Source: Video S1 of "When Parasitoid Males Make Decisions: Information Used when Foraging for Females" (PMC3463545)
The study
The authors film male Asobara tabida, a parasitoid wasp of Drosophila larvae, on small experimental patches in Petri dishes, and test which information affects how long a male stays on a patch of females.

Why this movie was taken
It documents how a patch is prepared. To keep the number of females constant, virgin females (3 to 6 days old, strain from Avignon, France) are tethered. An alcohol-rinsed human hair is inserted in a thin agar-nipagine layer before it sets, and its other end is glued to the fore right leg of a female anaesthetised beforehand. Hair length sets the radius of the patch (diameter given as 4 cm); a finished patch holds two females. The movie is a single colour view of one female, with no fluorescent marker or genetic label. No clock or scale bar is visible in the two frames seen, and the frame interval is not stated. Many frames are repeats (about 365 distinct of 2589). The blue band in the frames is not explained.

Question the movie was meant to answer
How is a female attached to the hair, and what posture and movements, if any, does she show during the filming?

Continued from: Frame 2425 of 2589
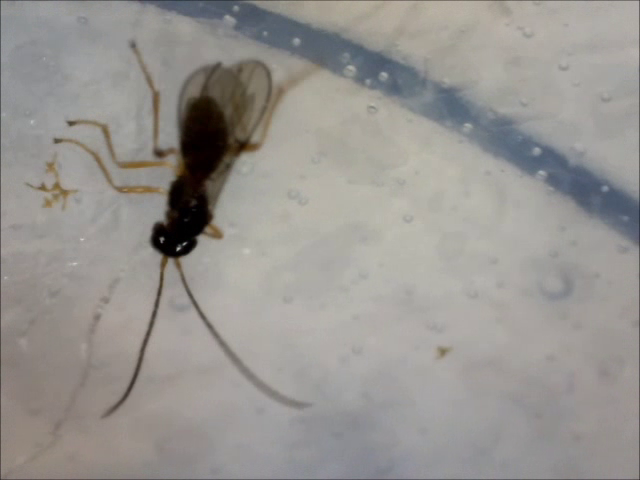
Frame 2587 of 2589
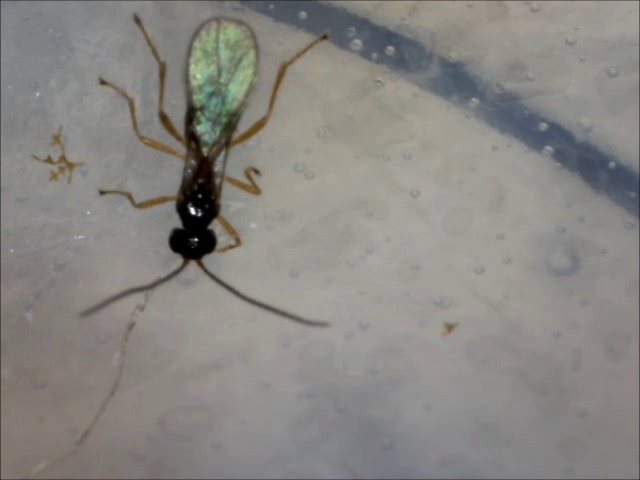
The awake female is held by her left foreleg, and here the tether is seen under load. The forceps take up the hair near its end and draw it away from her: her left foreleg, folded beside her head, unfolds and follows them, its foot moving nearly as far as the forceps tip while her head hardly moves. A fine straight strand runs from the tip to the foot. When the forceps let go, the leg springs back beside her head. A loose foot would not track the hair in this way, so this is the clearest evidence that glue joins them, at least against a gentle pull.

Afterwards one or both antennae whip through wide arcs, probably sampling air and ground, or a response to the tug. With the forceps gone she steps forward and adjusts her stance, her right foreleg reaching out and being set down on bare agar, so the other legs are free and under muscle control.

At the close she stands with wings folded and her left foreleg bent under the side of her head, where the faint end of the hair also leads. The join itself is hidden there, and she never walks out to the hair's full length, so its strength against her own pull remains untested.

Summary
The system is a female *Asobara tabida* fixed to a hair by one foreleg while anaesthetic leaves her nervous system and her muscles regain control. The file opens partway through the handling: frames 446–525 show her before it, and frames 526 to about 970 repeat frames 1–445, so there was one positioning sequence, not two. She is limp through it, wings spread, dragged by wing and leg without a step or wingbeat. Small antennal movements with no tool in view (from about 1206) may be the first sign of lightening anaesthesia. A slender tool then works her near foreleg at the hair's glassy end (about 1291–1320). Between about 1601 and 1661, in one continuous shot and while forceps tug her wing, she sweeps her antennae, sets her legs under her and folds her wings. Through frame 1873 she moves her antennae one at a time but takes no step. A title (seen by frame 1915) puts waking about five minutes later, and from about frame 2100 she steps and turns. The frame interval is unknown and the five-minute gap is unfilmed, so recovery cannot be timed.

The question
The movie largely answers it. The anaesthetised female is moved until a forefoot lies at the hair's end, and the leg is pressed there with a slender tool; glue is inferred from a glassy drop. After waking, the drop travels with that foot by about two head widths (2331–2416). When forceps draw the hair away (2476–2491), the foreleg unfolds and follows while her head stays put, then springs back, so the bond holds against a gentle pull. It is never tested by her own pull at full hair length. The tethered leg is her left as filmed, whereas the authors state the right; a mirrored film or a difference from the protocol could explain this. Posture is clear: limp, then standing with moving antennae (1661–1873), then stepping and turning on the tether (about 2100–2587).

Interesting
1. Antennal movement, then righting and wing folding, precede visible walking (from about 1206, 1601–1661, about 2100). Head and thoracic circuits may recover in sequence, or tethering and forceps contact may have shaped the order. Confidence is low to moderate. Filming tethered and untethered females continuously through recovery, with leg-touch tests, would separate these.

2. Her folded wings turn from iridescent to plain within about ten frames as they tilt (2496–2506), and look plain at 1771. Thin-film interference in the membrane, known as wing interference patterns in other small wasps (PMC3238038), is likely; a role in male recognition is a guess. Confidence is high for an angle effect, low for signalling. Measure reflectance at set angles, then compare male responses to females with intact or coated wings.

3. The handled forewing turned edge-on and apparently separated from the hindwing, yet the wings folded normally by about frame 1661. The hooks may uncouple under load and re-engage, protecting the membrane; wing couplings in bees and wasps are springy and robust (PMC8373159). Confidence is moderate for separation, low for function. High-magnification filming and flight tests after controlled tugs would check this.

